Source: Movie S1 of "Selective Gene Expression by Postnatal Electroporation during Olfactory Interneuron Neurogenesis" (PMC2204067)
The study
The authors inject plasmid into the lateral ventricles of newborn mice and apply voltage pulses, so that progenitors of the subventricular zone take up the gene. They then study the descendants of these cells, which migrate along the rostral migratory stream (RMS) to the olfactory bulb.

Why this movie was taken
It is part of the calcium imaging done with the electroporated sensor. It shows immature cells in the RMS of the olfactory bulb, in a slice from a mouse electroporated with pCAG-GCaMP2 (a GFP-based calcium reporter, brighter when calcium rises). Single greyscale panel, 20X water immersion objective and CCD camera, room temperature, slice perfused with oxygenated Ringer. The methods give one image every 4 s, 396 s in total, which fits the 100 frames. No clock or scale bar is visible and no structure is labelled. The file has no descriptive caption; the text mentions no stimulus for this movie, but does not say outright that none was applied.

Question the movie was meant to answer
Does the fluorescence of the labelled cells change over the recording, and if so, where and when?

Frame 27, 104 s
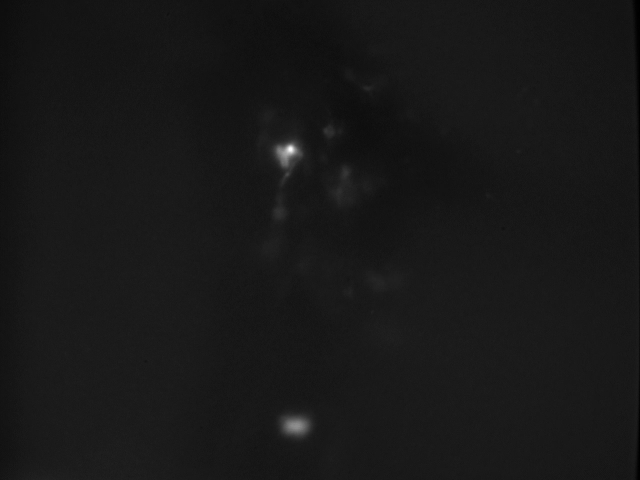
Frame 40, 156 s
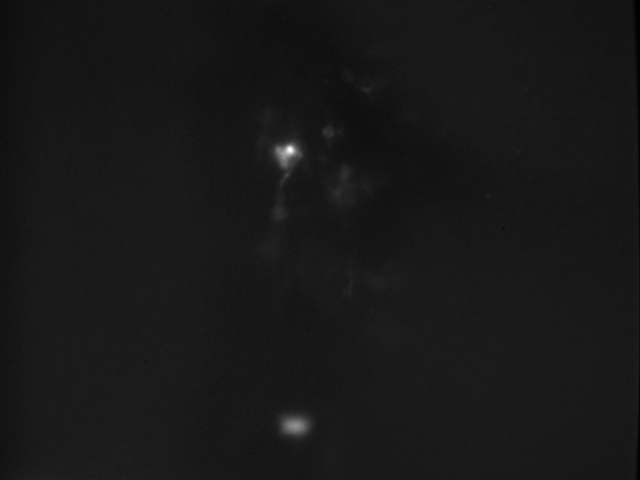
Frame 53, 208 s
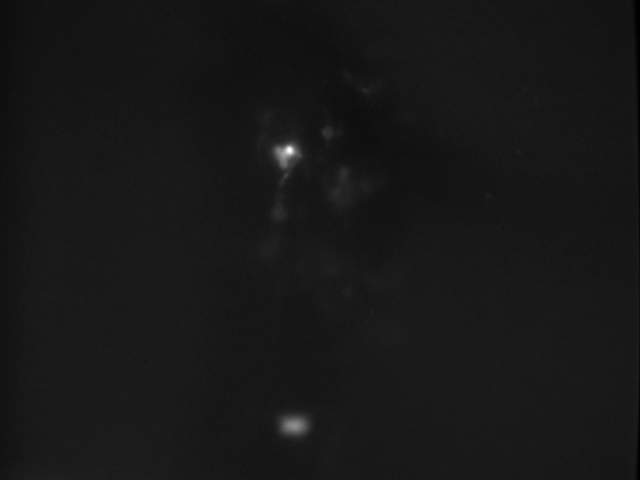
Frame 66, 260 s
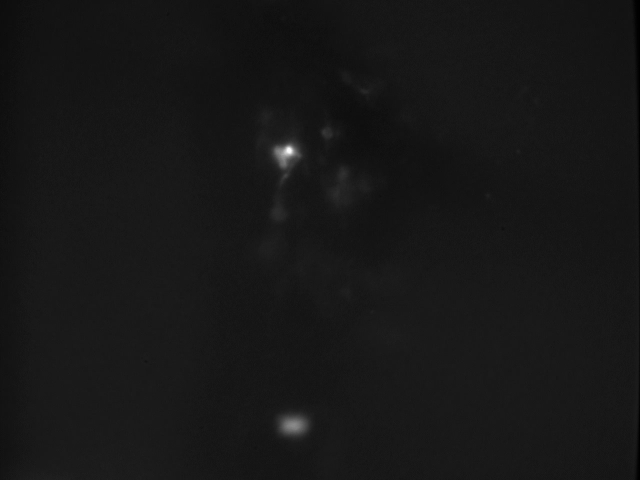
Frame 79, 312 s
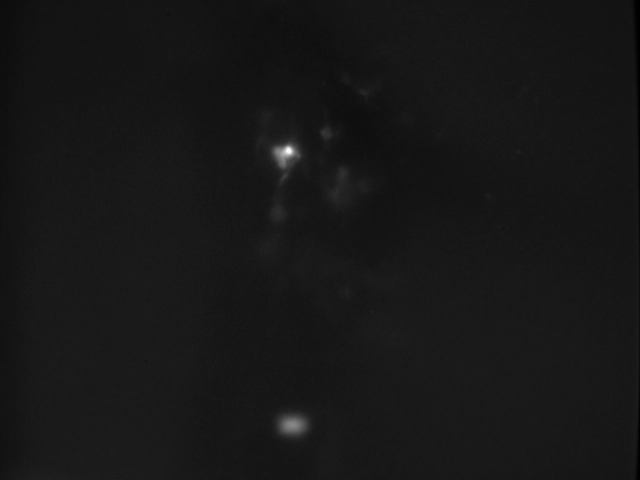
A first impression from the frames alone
A calcium sequence recurs about every 50 s, with nearly the same lags each round. Notes give peaks for the blurred patch at 92, 148, 200, 248, 300 and 348 s, with a new rise at 396 s (gaps 48 to 56 s). From 148 s on, the patch beside the swelling leads it by 12 s in four of five complete rounds (16 s in the other), and the middle patch usually leads by 8 s. The stable lag is inference beyond the period itself: cells with merely similar periods should drift apart in phase, so a slow signal passed along a chain, one glial or progenitor cell spanning the patches, or a common pacemaker all deserve weight. The background predicts calcium changes but not a regular ordered rhythm. The rises are only several per cent on blurred sites, so the contact sheets alone cannot confirm them.

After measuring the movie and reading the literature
Faint calcium pulses repeat about every 50 seconds
In one slice of young mouse olfactory bulb, 10 of 23 active spots pulse about every 45 to 52 seconds, in two neighbouring groups that slip out of step, so the beat is local; whether one spot triggers the next was not shown.

The main inference in this finding, that a stable lag points to linked cells, failed its test. Patch C's lag behind B or A is no steadier than unlinked oscillators of the same period and jitter would give (P = 0.09 and 0.29), and phase locking measured without hand-picked onsets agrees (P = 0.15 to 0.84 over five pairs). Power was only 0.36-0.71, so linkage is unproven, not refuted.

The rhythm is real. Around a bright, nearly steady cell cluster in the olfactory bulb's migratory stream, faint labelled patches brighten briefly again and again. The blurred patch beyond the swelling peaks at 92, 148, 200, 248, 300 and 348 s, as the first reader noted, and the other two named patches pulse at a similar interval from about 40 s. All three exceed every one of 300 background patches and shuffled versions of themselves; injected pulses were recovered. On a list of active sites chosen without regard to period, 10 of 23 are rhythmic and 13 are not. Blur means these are fewer than ten cells.

The order is a tendency. C rises after B, and after A, in seven of seven rounds, but after A's neighbour in six of seven. A and B are nearly simultaneous and lie on one elongated strip; C is a separate spot. The 12 s peak lag holds in three of five rounds, not four.

A second group, near the bright cluster, pulses every 44-46 s against about 50 s for the lower group. The difference in interval is modest (p below 0.05 in six of eight comparisons, uncorrected), but the lag between E and C sweeps from 9 to 46 s over seven rounds. That makes a perfusion pulse, lamp artefact or shared clock very unlikely. Motion and focus explain little, though E correlates about 0.33 with residual motion and C 0.27 with focus.

Spontaneous local calcium pulses are the best reading. Cause, coupling and cell type are untested. The paper shows electroporated cells positive for GFAP and for doublecortin in the stream, so glia, progenitors and neuroblasts all remain open.

The authors report 'intrinsic calcium waves' for this movie in one sentence. Of four figures opened, only Fig. 3G bears on it: apparently the same field under KCl, with another patch plotted. Spontaneous calcium activity is known in related tissue; the closest propagation paper could not be opened. What is left is a measured near-regular rhythm with two unlocked groups, in one slice.

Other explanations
1. Field-wide pacemaker, perfusion pulse, lamp or shutter: about 3%. Against: lag between the groups sweeps about 37 s; background and rectangle are not rhythmic.
2. Focus or stage motion: about 4%. Against: different phases at once, 0.02-0.03 px residual motion. For: E's motion correlation 0.33 and C's focus correlation 0.27.
3. Independent neighbours with similar periods, no coupling: about 45%. For: lag SD and phase-locking tests do not beat independence; interval correlations 0.08 (A-C), 0.14 (B-C) and -0.71 (A2-C). Against: C follows A and B in 7 of 7 rounds; the test is underpowered.
4. One cell spanning all three patches: about 15-20%. A plus B plausible (strip); C compact and late.
5. Slow signal passed from A/B to C: about 25%. Order fits; no test of mechanism possible here.
6. Neuroblasts ('immature cells', the authors' term) rather than glia or progenitors: about 40-45%; no marker in the movie.
Rivals 3-5 concern coupling and 6 identity, so they do not sum to one.

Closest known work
Nearest opened: PMC2204067 (source), same movie, 'intrinsic calcium waves' only. Left as new: the measured near-regular 45-52 s interval at 10 of 23 sites and the two unlocked groups.
PMC3904109 (opened in passages): postnatal SVZ slices, spontaneous transients at 4.8 per min, and cites Lacar 2011 for GFAP-positive cell waves reaching 10-15 cells. Same: lineage, spontaneous activity in slice. Differs: SVZ not bulb RMS; no fixed-period rhythm in the passages read.
PMC3893197 (opened in passages): slow, repeatedly synchronous, mGluR5-dependent oscillations in striatal astrocytes and putative neurons; 7.6 mHz in putative neurons (about 130 s). Differs: region, cells, slower.
PMC4820452 (review, opened in passages): SVZ calcium waves and coupling of 50-60 cells, citing Lacar 2011.
PMC10023654 (opened in passages): calcium fluctuations in adult-born juxtaglomerular cells in vivo; 2 min records, later stage.
Not openable: PMC3237798 (Lacar 2011), probably the nearest precedent for propagation, so novelty against it is unchecked; PMC2861893, PMC2918349. PMC7244196: abstract only, infra-slow accessory bulb mitral cell rhythms.

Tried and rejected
Stable lag as evidence of coupling: tested three ways (resampled lag SD, interval correlation, phase locking against matched independent oscillators) and not supported. A shared clock for both groups: rejected by the lag sweep. The slope p-values for that sweep (<= 0.0005) are not relied on, because successive lags of drifting clocks are not independent. Automatic onset matching in a check was confused by extra small events (A at 211 s, B at 264 s); for checks I listed onsets by hand without these and, for a check, without C's weak first event, knowing the hypothesis; the phase-locking test in a check avoids that choice and agrees. The 50 s phase map assumes one frequency and is not used. G (0.18, p = 0.14), H (0.28, p = 0.04), I, J, K and L are not counted as rhythmic. No wave speed is given: no scale bar, pixel size uncertain. Tests that cannot be run here: blockers, markers, faster or longer imaging.

